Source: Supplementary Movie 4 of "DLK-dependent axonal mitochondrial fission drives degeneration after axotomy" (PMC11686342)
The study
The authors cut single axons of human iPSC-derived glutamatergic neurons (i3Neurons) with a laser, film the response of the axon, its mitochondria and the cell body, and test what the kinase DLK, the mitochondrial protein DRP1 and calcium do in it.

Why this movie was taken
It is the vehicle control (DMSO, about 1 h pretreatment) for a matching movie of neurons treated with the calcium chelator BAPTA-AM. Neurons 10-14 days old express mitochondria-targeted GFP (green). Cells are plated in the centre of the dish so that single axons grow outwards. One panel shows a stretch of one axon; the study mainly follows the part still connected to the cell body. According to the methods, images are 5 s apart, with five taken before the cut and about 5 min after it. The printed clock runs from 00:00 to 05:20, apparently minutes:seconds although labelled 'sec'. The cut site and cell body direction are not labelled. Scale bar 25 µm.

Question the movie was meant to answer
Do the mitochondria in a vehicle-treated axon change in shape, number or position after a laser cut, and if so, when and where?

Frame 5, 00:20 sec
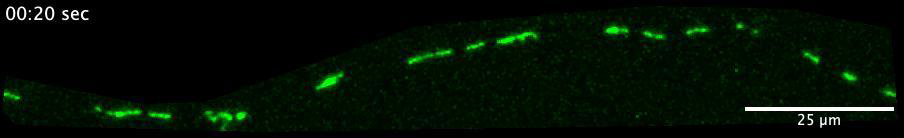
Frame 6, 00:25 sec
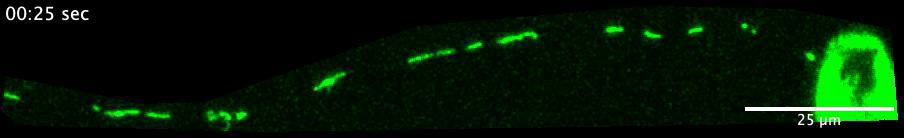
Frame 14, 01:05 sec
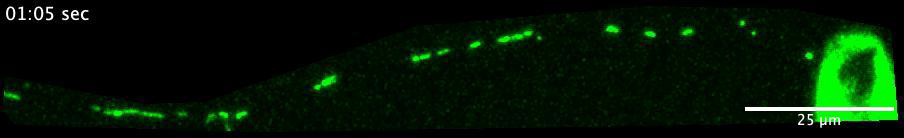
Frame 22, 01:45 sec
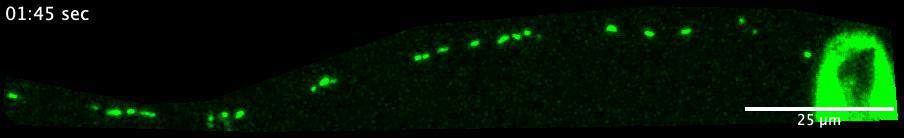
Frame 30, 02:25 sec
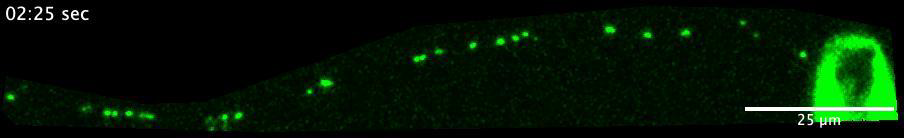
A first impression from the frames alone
Rods collapse onto the end facing away from the cut, even far from the injury. Comparing the pre-cut images with those after about 03:00, several final dots lie near where the away-facing tip of the original rod was, while the cut-facing tip has withdrawn by about 2 µm. The notes report tip withdrawal at the first post-cut image only; by eye this polarity persists and recurs in distant organelles that respond much later. Symmetric rounding would leave dots at the rod centres. Bulk axon retraction is a rival, but two small dim organelles about 17-20 µm from the cut end slightly nearer the cut, which does not fit uniform sliding. Inference: mitochondria could be anchored at one end, pulled by a retrograde-type motor bias, or exposed to a signal that reaches the cut-facing tip first. The cell-body side is unlabelled, so polarity relative to the soma is unknown.

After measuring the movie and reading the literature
Injured-axon mitochondria often shrink from the wound-facing end
In four filmed human nerve fibres cut with a laser, 19 of 24 separate rod-shaped mitochondria drew in more at the end facing the wound than at the other end; part of this is the fibre itself shifting, and the cause of the rest was not tested.

What cannot be tested comes first: no movie carries a membrane marker or shows the distal stump, so cause and direction relative to the cell body stay inferred.

Axonal mitochondria in the cut neuron turn from rods into dots. The reader said that the dots lie where the far ends of the rods had been, even far from the wound. I followed both ends of each rod. Near the cut this holds in 3 of 3 separate rods. At 27 and 33 µm the far end stays within about 0.12 µm for some 90 s while the wound-facing end comes in by about 1.9 µm and the brightness centre moves almost 1 µm; the rod at 20 µm also travels away. Farther out it fails: rods at 58 and 138 µm first shrink from both ends or more from the far end, and later join a common 0.3-0.5 µm shift of the axon.

Across four axons without chelator, 19 of 24 isolated rods withdraw more at the wound-facing end and 2 do the reverse; 15 of 19 and 2 without the source movie. Other counts are less kind. The hand-picked set gave 14 of 23. Long rods are symmetric. In Movie 11 rods beyond about 85 µm are symmetric or reversed. The chelated axon has only three usable rods, none biased, so calcium dependence is not established.

Sliding explains part of it. In Movie 1 small dots move about 0.5 µm away by 80 s, enough to account for two of its five biased rods. In the DLK-inhibitor axon a second label, DLK-GFP, shifts at most 0.34 µm in 11 of 14 stretches, while rods at 7 and 39 µm lose 1.25-2.1 µm from one end; three stretches move 0.5-1.5 µm. Subtracting nearby landmarks by hand leaves about 15 of 24 biased and 3 reversed. Neighbouring rods also differ more than smooth recoil would allow.

I give even odds that an organelle-level polarity exists beyond sliding. A held far end, a motor pull and local flow are not separated. A signal that simply arrives first at the near tip is unlikely, as the far tip does not catch up.

The paper reports shrinkage, fission, counts and lengths, not which end withdraws. Eight searches and three other papers opened in part showed no earlier report. The nearest, PMC8209475, measures post-axotomy shortening without end polarity. What is left as new is a biased count in four axons, not a mechanism.

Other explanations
1. Axon sliding or recoil plus symmetric rounding (main cause about 0.3). For: common 0.3-0.5 µm shift in the source movie, Movie 1 dots, three moving DLK windows; it explains the distant rods. Against: low shift in 11 of 14 DLK windows, non-smooth neighbours; would need slide equal to half the shrinkage at each time in two rods.
2. Local axoplasm flow (about 0.2): not excluded. Against: the dots at 13 and 16 µm in the source movie show no steady outward movement.
3. Ordinary organelle transport in either direction coinciding with rounding (about 0.1): reversed rods and the moving 120 and 117 µm rods fit this; the net direction does not by itself.
4. Signal reaching the near tip first (<0.05): the away tip of the near rods does not catch up; calcium is raised along the imaged axon by 4 s (Fig S1b).
5. Stage drift, threshold, taper, saturation (<0.05): mask fixed, centroid moves, two thresholds agree, pre-cut centroid central. Saturation limits precision.

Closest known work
Nearest opened: PMC11686342 (source): same cells and movies, shrinkage and DRP1/DLK/calcium-dependent fission. New: which tip withdraws.
PMC8209475 (opened, selected passages): axotomy shortens and fragments axonal mitochondria through Drp1; lengths, no end polarity in the passages read.
PMC4282704 (opened, selected passages): calcium influx from capsaicin shortens axonal mitochondria; no wound, no polarity found.
PMC3264548 (opened by keyword): Drosophila axotomy and transport; no mitochondrial shape polarity found.
Abstracts only: PMC4930613 (syntaphilin anchoring), PMC9025594 (LIS1/NDEL1), PMC8319186 (TRAK2), PMC3767916 (Miro review): possible machinery.

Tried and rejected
Flare as drift fiducial: rejected, saturated and bleaching. Straightened paths in Movies 1 and 5 missed the axon; replaced by full-width maximum projections, which slightly underestimate tilted lengths. First manual rod set gave a weaker result and is kept above as evidence against; the automatic rule, chosen after it, leaves out rods over 7 µm and crowded rods. Manual BAPTA rod at 29 µm showed a C bias (1.06 at +80 s) with a clipped away tip. Correlation of bias with distance (rho -0.2, p 0.34-0.37) and with pre-cut brightness offset (rho -0.04 to -0.15): not significant. Hand landmark subtraction is post hoc.

